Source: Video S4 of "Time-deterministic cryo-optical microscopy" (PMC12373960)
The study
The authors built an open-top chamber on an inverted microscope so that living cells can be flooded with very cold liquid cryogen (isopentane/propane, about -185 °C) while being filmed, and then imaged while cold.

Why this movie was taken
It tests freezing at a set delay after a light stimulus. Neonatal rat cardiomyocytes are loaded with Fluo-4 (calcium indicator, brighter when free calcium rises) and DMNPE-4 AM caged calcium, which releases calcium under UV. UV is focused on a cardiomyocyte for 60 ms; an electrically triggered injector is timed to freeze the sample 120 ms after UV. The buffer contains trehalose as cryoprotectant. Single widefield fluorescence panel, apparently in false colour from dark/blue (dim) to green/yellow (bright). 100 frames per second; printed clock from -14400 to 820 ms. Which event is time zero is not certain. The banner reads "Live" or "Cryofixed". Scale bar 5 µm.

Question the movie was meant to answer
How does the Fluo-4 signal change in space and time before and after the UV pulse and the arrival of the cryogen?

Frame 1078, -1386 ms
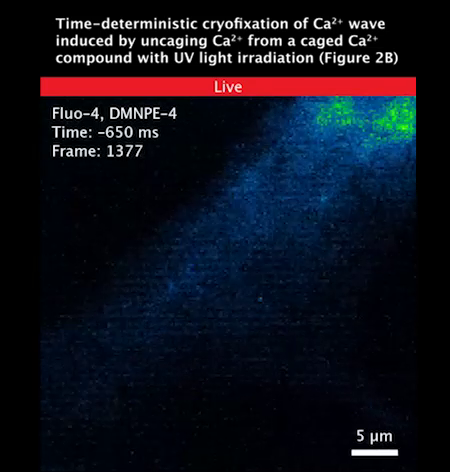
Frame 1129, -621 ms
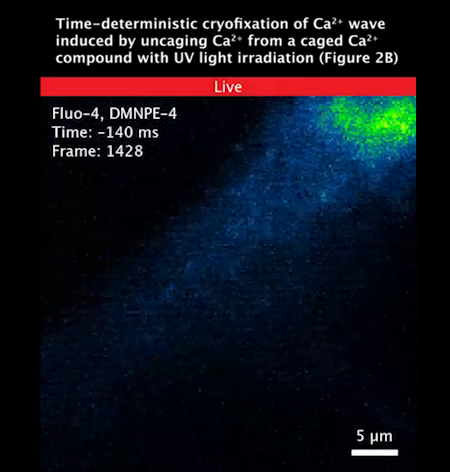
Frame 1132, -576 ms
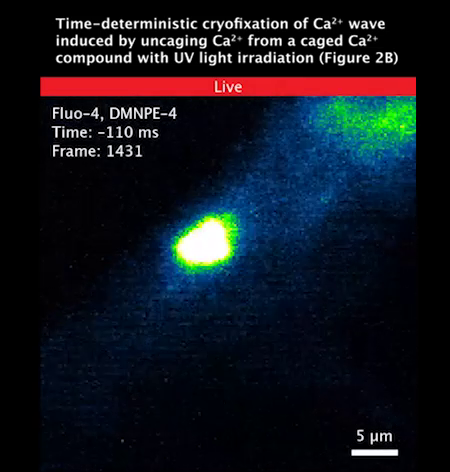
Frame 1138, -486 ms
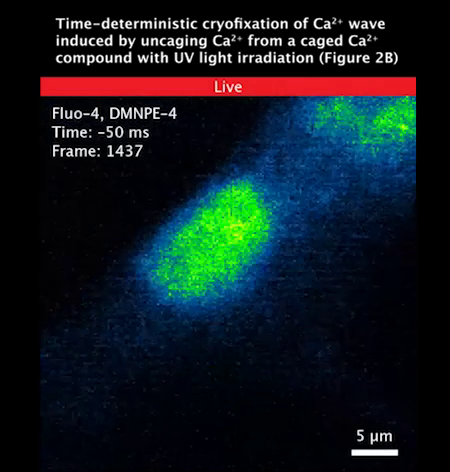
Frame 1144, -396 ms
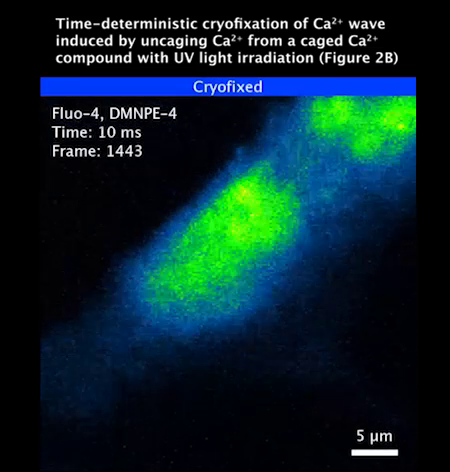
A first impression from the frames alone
Brightening on cryogen arrival could include cooling-triggered release from the reticulum, not only a dye effect. Seen: between -20 and 10 ms cytosol ahead of the wave brightens at both ends while the wave core hardly changes; the link brightens further until about 130 ms. Established: rapid cooling of cardiac muscle opens ryanodine receptors and empties the sarcoplasmic reticulum (rapid cooling contracture). Inference: regions with full stores would brighten and the core, already discharged or near dye saturation, would not, which is the pattern here. The notes considered only the temperature response of the dye. Cooling may be too fast for much release, but the slower brightening of the link leaves a window. If real, the method itself would trigger the signal it is meant to trap in this cell type.

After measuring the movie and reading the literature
Freezing brightens resting heart cells' calcium dye more
When the cryogen hit this one heart cell, all six dim areas measured brightened 1.3- to 2.5-fold within 30 ms while the wave core looked flat; the paper already plots such an effect, the flat core is imposed by display normalisation, and whether stored calcium contributes was not tested.

The deciding test, freezing with stores emptied or receptors blocked, is not in these movies, so the cause of the brightening is untested.

What is seen is clear. In this one cell, 6 of 6 dim regions brightened between -20 and 10 ms. Link and far arm roughly doubled, then settled near 2.8 times their earlier level; the link's step was seven times the largest quiet step, but the far flank's only 1.4 times. Background stayed dark. Dim areas also rose in 2 of 2 other movies measured: 2 of 2 boxes in S1 and 4 of 4 in S6.

Two features offered as signs of release fail. The flat core is set by the display: each frozen image was divided by the mean of a selected cell area. Core noise falls at 10 ms and then triples at steady brightness, as a changing gain would give. The slow phase is not special to the link: arm, lower cytosol and lower right also keep rising after 10 ms. Fig. S7 accounts for it: low-calcium cytoplasm rises about 4.7-fold and stays high, while high-calcium cytoplasm rises about 2-fold and fades. Their ratio resembles the link and arm curves. That match explains the time course, not the mechanism.

I infer that cold brightens low-calcium dye or autofluorescence more than calcium-bound dye. Fig. S7 nuclei, which lack an internal reticulum, brighten more than cytoplasm, and one S6 nucleus nearly doubled in a single frame. Cooling at 10,500 degrees C per second or faster leaves only milliseconds of liquid, whereas the cooling release I read about took up to 3 seconds and freed about 45% of the store.

Several measurements do not fit neatly. The far flank, about as bright at rest as the link, rose only 1.5-fold. The lower right, dimmest of all, rose 2.1-fold and lagged. Added light follows the resting image (r 0.91), but also live-wave amplitude (0.74). The arm ended above its live-wave peak, the other five regions below theirs. The paper's buffer titration keeps its shape when frozen, which does not show the low-calcium excess seen in cells, although its normalised axis could hide it. Wave advance within the 30-ms gap probably adds light beside the core.

I put meaningful store release at 6%. The brightening itself is already in the source paper. The practical caution is that low- and high-calcium areas in these frozen displays cannot be compared at face value.

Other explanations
(a) Cooling-triggered reticulum release contributing meaningfully: about 6% in all, about 2% as main cause; not tested. For: rapid cooling releases about 45% of store calcium in ferret muscle (PMC3337403); correlation with wave amplitude (r 0.74); uneven folds; preserved titration. Against: that cooling took up to 3 s to reach 3 C; nuclei brighten more (Fig. S7; one S6 nucleus); late brightening is in solid (inference). Frozen level v live-wave peak is mixed: below it in link (142 v 237), second link (149 v 244), lower (30 v 78), lower right (16 v 41) and far flank (51 v 78), above it in the arm (25.5 v 22.3); because the scale is renormalised this does not exclude partial release. (b) Core saturated or discharged: not needed, and not testable in a display normalised to a bright area. (c) Normalisation alone: rejected; pure gain cannot change link/core or arm/core ratios. (d) Wave advance during the 30-ms gap: likely adds beside the core (lower cytosol already 1.52 at -20 ms; live link 90 to 151 over the matching 60 ms), but the arm barely changed then in the live wave. (e) Cold-enhanced autofluorescence: the authors' suggestion; not separable. (f) Haze or frost: background flat at 10-70 ms; its later rise (1.5 to about 4) tracks noise gain.

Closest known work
Nearest: PMC12373960 (source, opened), Fig. S7: same brightening, larger at low calcium. What is left as new is only the untested idea that part is store release. PMC3337403 (opened, passages): cooling from 24 to 3 C within 3 s releases about 45% of reticulum calcium in skinned ferret muscle; same proposed mechanism, much slower cooling, different preparation. Search only, not opened: PMC5072694 (Fluo-4 depends strongly on temperature; a pressure study) and PMC13057215 (timed cryofixation of rat hearts, sarcomere length).

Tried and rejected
Frost or haze (background flat); ordinary flicker (quiet-step null; margin only 1.4-fold for the far flank and 1.7-fold for lower right); slow phase confined to the link; core discharge as evidence (normalisation). Correlation with live-wave amplitude (0.74) against resting image (0.91) is too weak to discriminate. An automatic search for the S5 banner switch failed, so S5 was not quantified. A search for low-temperature behaviour of calcium-free Fluo-4 found nothing relevant.

